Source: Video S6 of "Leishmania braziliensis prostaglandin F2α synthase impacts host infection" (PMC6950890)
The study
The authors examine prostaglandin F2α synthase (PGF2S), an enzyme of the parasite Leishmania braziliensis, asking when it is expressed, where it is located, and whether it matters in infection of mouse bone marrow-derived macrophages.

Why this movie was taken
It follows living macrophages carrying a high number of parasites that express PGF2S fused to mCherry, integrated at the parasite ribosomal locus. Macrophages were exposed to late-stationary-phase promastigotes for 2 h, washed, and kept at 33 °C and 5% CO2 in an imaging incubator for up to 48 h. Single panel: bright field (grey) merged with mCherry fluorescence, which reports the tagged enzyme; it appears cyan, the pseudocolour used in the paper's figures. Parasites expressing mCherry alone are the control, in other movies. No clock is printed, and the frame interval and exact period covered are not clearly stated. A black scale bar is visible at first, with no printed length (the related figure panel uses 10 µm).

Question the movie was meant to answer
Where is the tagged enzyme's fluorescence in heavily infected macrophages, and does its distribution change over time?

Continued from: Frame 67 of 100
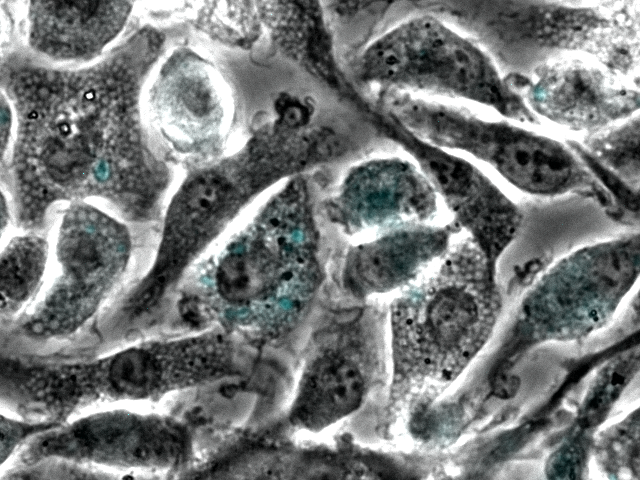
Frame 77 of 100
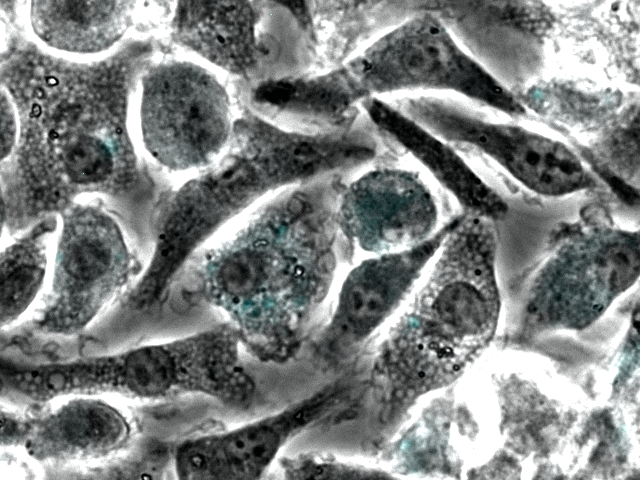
The vesicle-packed macrophage has kept a parasite: its blurred label sharpens into a compact PGF2S-mCherry body beside the nucleus and stays there, so the overlap had only hidden it.

The small infected host stretches into a spindle, and its haze becomes fainter as it thins while its nucleus clears. A label that fills the cytoplasm would behave this way, being dimmer in a thinner cell; a ring of signal still surrounds the dark nucleus, so thinning does not argue against enzyme outside parasites. The right-hand host withdraws its tail but keeps its even haze.

The heavily infected macrophage holds its position and pushes out a ruffled rim, mostly unlabelled. Its parasite signal is reduced to a few small, rounded spots and finer grains around a sharp nucleus. With the nucleus in focus, shrinkage or loss of parasites fits better than a focus change, though small amastigotes could account for some spots; division is not shown.

Above, a long, unlabelled cell abruptly loses its thin rear process and shortens, probably through adhesion release and contraction. A phase-bright mass with patchy label moves in at the lower right, again adding signal without multiplication.

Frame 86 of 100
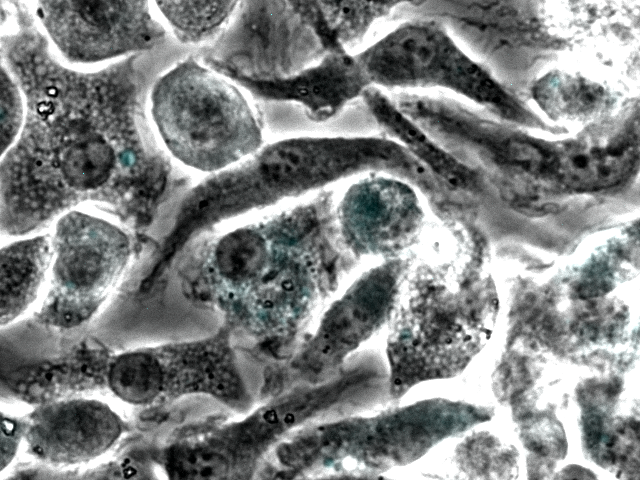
The crowding mass now overruns the right-hand infected macrophage: within a few frames the host's nucleus disappears beneath a phase-bright layer and PGF2S-mCherry shows mainly along the upper edge. The label still outlines an intact cell through the layer, and earlier covered hosts survived, so I would not call this death. From the same mass, a labelled cell emerges and finally stretches into a spindle, mostly hazy with a few compact spots.

A small dark body touches the vesicle-packed macrophage and seems to cross its nucleus. That host then rounds its free edge and becomes bright at its upper end, hiding the nucleus, but keeps its compact parasite label. Engulfment or simple overlap would both fit.

In the heavily infected macrophage, the nucleus moves to one edge and signal gathers opposite it, finer and more granular than the earlier ovals, with only dim spots left. Its nucleus is sharp, so defocus is unlikely; parasite breakdown with label scattered through host vesicles or cytoplasm fits best. The small spindle host's haze returns at its blunt end as it shortens, again tracking thickness. In the foamy cell, by contrast, the parasite persists as one bright, rounded, flagellum-free body beside the nucleus.

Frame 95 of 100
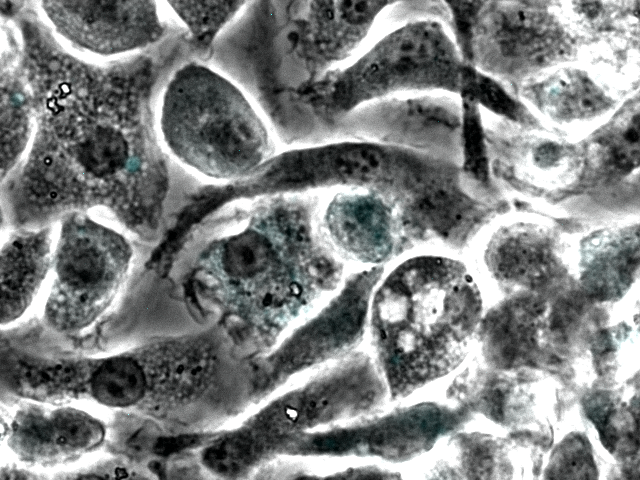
The vesicle-packed macrophage rapidly develops large, clear vacuoles. It is still finely granular when its upper end stretches out, then several swollen compartments appear, merge into or give way to one dominant space, and are several again as the cell rounds. Fusion of macropinosomes or endolysosomes would fit, as would stress-induced swelling. The vacuoles lack evident PGF2S-mCherry, while a faint compact label remains at the cell's lower end, so they are probably not simply enlarged parasite vacuoles. A grey body enclosed at its side margin could be engulfed material or an overlapping fragment.

The brightness at this host's upper end disappears just as a phase-bright ball with faint label appears nearby and drifts away, favouring overlap there over engulfment.

The heavily infected macrophage keeps granular signal opposite a sharp nucleus, without ovals returning over many frames, so lasting parasite breakdown is more likely than refocusing. Its hazy-labelled neighbour stays rounded, and label still fills its cytoplasm without distinct bodies. The foamy cell's single compact body follows its nucleus, showing that a parasite can keep its enzyme while label disperses elsewhere.

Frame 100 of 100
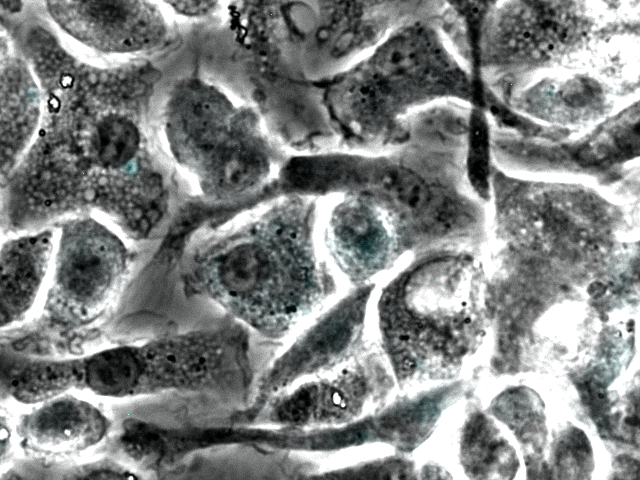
The vesicle-packed macrophage consolidates its clear vacuoles: several give way to one large space within a single frame, and this one lasts, shrinking somewhat as the cell flattens at its margin. Fusion of macropinosomes or endolysosomes is the likeliest cause, followed by fluid loss or a focus change. The vacuole carries no evident PGF2S-mCherry, and a faint compact spot persists outside it at the cell's lower end.

The crowding cells beside it stay bunched, then abruptly give way to a broad granular sheet, probably a macrophage spreading over or among them; label remains only in patches along its far side.

The heavily infected macrophage draws in its ruffled skirt and keeps weak granular signal around an unlabelled nucleus, with almost no compact bodies left. The foamy cell still retains one bright, rounded body, which has kept more than half of its early signal, so fading alone cannot explain why the other host's bodies vanished. The movie therefore ends with enzyme held in a compact parasite in lightly infected hosts and dispersed around dark nuclei in the heavily infected ones. Parasite multiplication is not shown, and lysis cannot be told from export; only a comparison with mCherry alone can say whether dispersal is particular to PGF2S.

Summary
Macrophages carrying *L. braziliensis* with PGF2S-mCherry stay motile while the label moves from distinct parasites to the host cytoplasm in heavily infected cells. No clock is printed, so times are frame numbers within at most 48 h; sizes assume a 10 µm scale bar.

At frames 1–15 the parasites are oval or slender, with long labelled flagella looping inside their hosts. From about frame 18, granular label appears in the elongated host and its bodies shrink; by frame 40 they hold about 9% of its signal, against 69% at frame 15, while its total is almost unchanged. The central host follows more slowly: compact bodies hold about 60% of its signal at frames 9–17, 36% at 61, 13% at 85 and 2% at 100. A right-hand host's large parasite breaks up over frames 34–54 as its cytoplasm stays evenly lit. In the upper foamy cell, by contrast, one parasite loses its flagellum by about frame 64, rounds from about 5.5 × 2.8 to 3.1 × 2.8 µm, and stays bright. Cells lost beneath neighbours usually reappear alive. Parasite multiplication is never seen.

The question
Early on, the tagged enzyme fills the parasite body and flagellum. Later it is also diffuse or granular in the cytoplasm of heavily infected hosts, sparing the nucleus. Defocus explains this poorly, because nuclei are sharp. Autofluorescence explains it poorly too, because cells away from visible parasites show almost none. Bleaching cannot move signal from bodies to cytoplasm, and the foamy-cell parasite keeps over half of its signal. Some of the frame-1 haze was out-of-focus parasites.

The movie does not separate export by living parasites from lysis and digestion. Other *Leishmania* molecules, lipophosphoglycan and GP63, do leave the vacuole for the host endoplasmic reticulum (PMC6687203). In the mCherry-only movies, fainter nucleus-sparing haze also appears in hosts and their bodies dim too, but those hosts carry far fewer parasites, so dispersal cannot be called specific to PGF2S.

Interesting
1. Label leaves compact bodies while the host survives (frames 18–100). The redistribution is well supported; its cause is open. Parasite membrane and viability markers, LAMP1, and mCherry-only infections matched for parasite number would separate export from killing.

2. A macrophage acquires a flagellated parasite at the foamy cell's margin (frames 10–12). The body becomes two small spots by about frame 33; two persist beyond frame 64, and one faint spot remains at 100, probably as fragments. Uptake is fairly certain; whether the parasite was free or taken from the neighbour is not. Differently labelled hosts imaged in 3D would tell.

3. Parasite fate differs between hosts: a single parasite in a foamy cell rounds up and persists, while bodies in crowded hosts vanish. Parasite number, host lipid content or activation could matter. The contrast rests on few cells; counting many hosts by parasite load would test it.

